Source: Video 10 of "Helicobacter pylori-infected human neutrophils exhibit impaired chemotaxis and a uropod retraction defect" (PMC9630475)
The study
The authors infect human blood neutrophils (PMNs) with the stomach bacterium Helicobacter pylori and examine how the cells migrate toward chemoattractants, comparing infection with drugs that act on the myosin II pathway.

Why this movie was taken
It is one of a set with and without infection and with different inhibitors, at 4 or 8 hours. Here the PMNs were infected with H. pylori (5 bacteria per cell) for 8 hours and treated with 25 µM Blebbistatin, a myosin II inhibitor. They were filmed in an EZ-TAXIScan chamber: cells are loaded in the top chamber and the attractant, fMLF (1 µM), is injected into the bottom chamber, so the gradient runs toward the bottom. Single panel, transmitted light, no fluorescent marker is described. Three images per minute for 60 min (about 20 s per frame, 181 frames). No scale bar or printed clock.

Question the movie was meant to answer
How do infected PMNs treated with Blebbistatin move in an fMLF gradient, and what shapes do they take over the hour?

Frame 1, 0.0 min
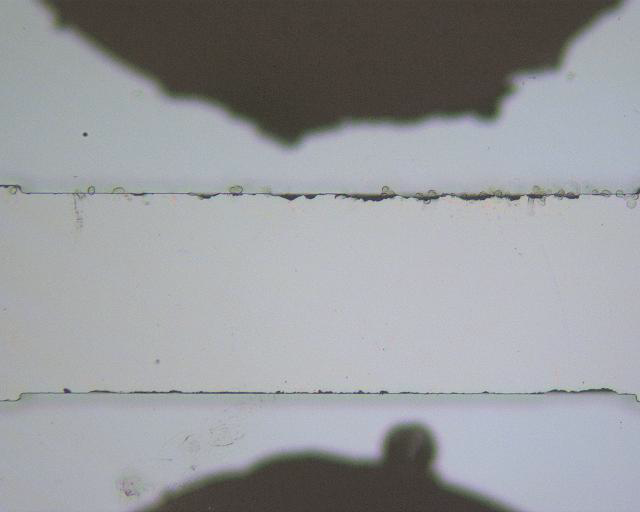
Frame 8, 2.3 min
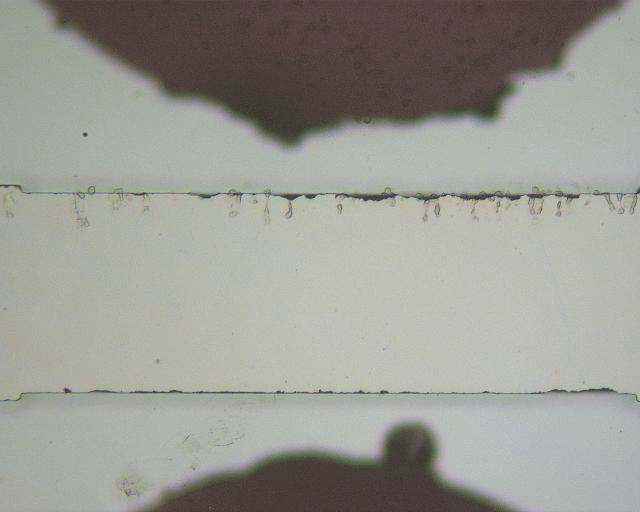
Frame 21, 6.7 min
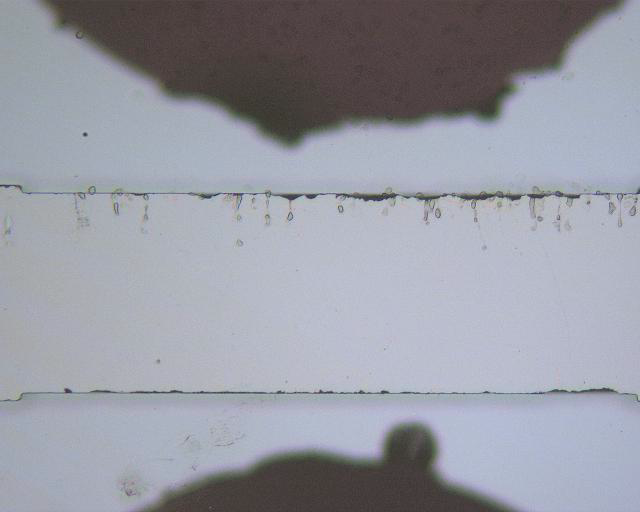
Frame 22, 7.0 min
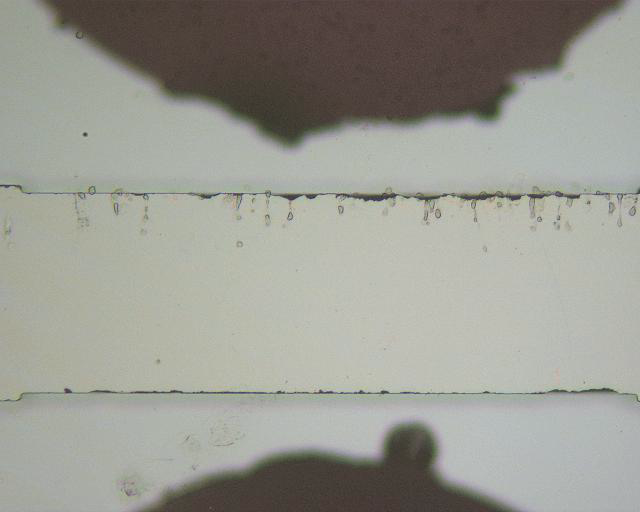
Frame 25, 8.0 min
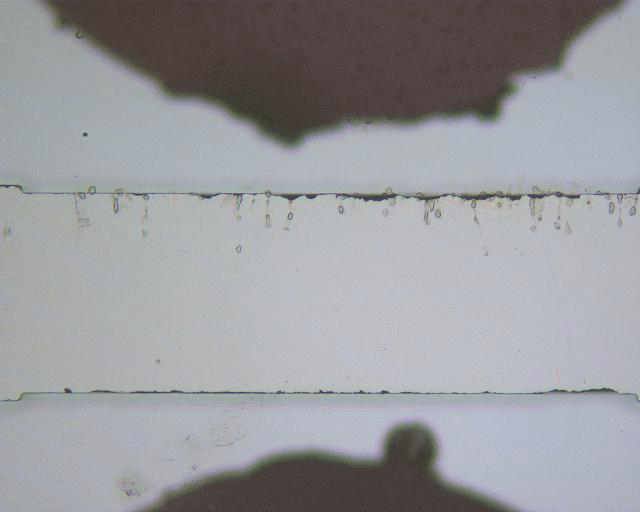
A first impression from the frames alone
Infection plus Blebbistatin seems to limit travel more than either treatment alone. Seen here: most cells remain near the upper lip at 60 min, although fronts entered by 2.3 min. Earlier comparison in the notes: by about 40 min the lower half held about 4 of 27 detected objects here, 26 of 34 with Blebbistatin alone and 12 of 19 with infection alone, where many had already crossed. Inference: infection may strengthen adhesion or weaken polarity so that cells come to depend on myosin II for rear release. The lengthening stalks suggest failed detachment, but the stalled compact cells argue for a second defect.

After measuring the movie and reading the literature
Bacteria plus myosin drug nearly stall neutrophils
In one movie, only about 3 of 23 human neutrophils that were both infected with H. pylori and given a myosin II blocker got past halfway in an hour, less travel than in the single movies of either treatment alone; the paper already plots this effect.

Movies alone cannot settle the comparison: there is one per condition, and loading and channel are not matched. Adhesion, viability and nuclei were not measured in the combined condition, and no interaction test exists.

Within that limit, the first reader's observation holds. A neutrophil advances by pushing out a front and then contracting and releasing its rear, the step that needs myosin II. With infection and Blebbistatin together, about 20 of 22 bodies were still in the upper half at 60 min; 2 were in the lower half and one more whole cell had crossed. At 40 min the lower half held 8% of cell signal, against 76% with Blebbistatin alone and 56% with infection alone. At 4 h the combined movie is again behind Blebbistatin alone, 30% against 58%.

One confound matters. This channel has a crusted lip and few cells in the upper well, and its lip matches only the 4 h combined movie (r=0.75). Two of the three far-travelling bodies began where the crust is thin. Yet cells in the 4 h movie spread well past the same lip, and Fig 5E shows the same order at n=3.

The likely cause is a rear that does not let go. Bodies sit on stretched stalks. In one traced event the front broke off and moved on at 7.9 um/min while the rear moved 0.2. Only 2 of 4 detached-looking pieces were fast, so this is an example and not a rule. It does show that one compact 'stalled' object was a remnant; most compact bodies were not traced, so a second defect is weakened, not excluded. Greater adhesion is not established: Supplementary Fig 7A means are higher with infection but p>0.06. Nor do infection and Blebbistatin simply lower myosin activity together, since both raise S19 phosphorylation.

The source already reports the result. The text says drug effects were 'exacerbated when combined with infection', Fig 5E plots it, and the Discussion cites this movie for near total ablation of uropod retraction. 'More than either alone' is supported. A new dependence on myosin II is not: my eye readings of Fig 5E give 10 observed against 9 expected if effects add, or 26 if they multiply; at 4 h 35 observed exceeds both 18 and 32. Real, but ordinary and already in print.

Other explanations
1. Channel or loading artefact: ~20% as main cause, likely contributor to the size of the gap. FOR: crusted upper lip and few cells in the upper well in Video 10; its lip profile matches Video 6 (r=0.75) and the other 8 h movies at no more than 0.17, so condition and channel are confounded; 2 of the 3 far-travelling bodies started at the left (x<120), where the crust is thin. AGAINST: cells spread across the terrace in Video 6 with the same lip; others at thin-crust sites in Video 10 (x~125, 146) stayed near the lip; Fig 5E gives the same order at n=3.
2. Stronger adhesion after infection: ~25% as contributor. FOR: higher means in Supp Fig 7A (about 100 vs 300 on fibrinogen, 400 vs 700 on serum, n=3). AGAINST: p>0.06 and the authors reject it. Untested with Blebbistatin.
3. Second defect in compact cells (polarity or viability): ~20%. FOR: several bodies near the lip (e.g. x~440, 495, 611) hardly move and show no clear front. AGAINST: 1 compact object is traced to a severed cell and 1 more is probable (x~146, which had a long thread to a front at 40 min); most compact bodies were not traced. Chemotactic index with both is similar to infection alone at 8 h (Fig 5D). Viability untested.
4. Weak gradient: ~5%. AGAINST: pieces and whole cells move straight down-terrace.

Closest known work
PMC9630475 (source, opened): the same effect, from this movie and n=3. Left as new: nothing for the finding itself; only the additive-scale reading and the severed-front event are not described in the passages read.
PMC3808352 (opened, passages): filamin-A-null mouse neutrophils fail to retract the uropod through reduced RhoA/myosin contraction and adhere more; same phenotype class, genetic, no infection or drug combination in the passages read.
PMC7842913 (not opened, search abstract): Bartonella BepC causes host-cell fragmentation after failed rear retraction; a precedent for severing, other cell type.
The source cites epithelial work where CagA-driven elongation is enhanced by low Blebbistatin (not opened) and excludes a need for CagA in neutrophils.

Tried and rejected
Automatic track speeds as main measure (stalks split cells, debris enters). Detections below the lip in Video 10 (needle shape). 'No cell crosses in Video 10': wrong, one does. Fast detached pieces as a general rule: only 2 of 4 followed were fast. Video 3 lower-half share at 40 min: uninformative. Drift or repeated frames: not supported. Searches for severed neutrophil fronts gave nothing direct in neutrophils; limited index.

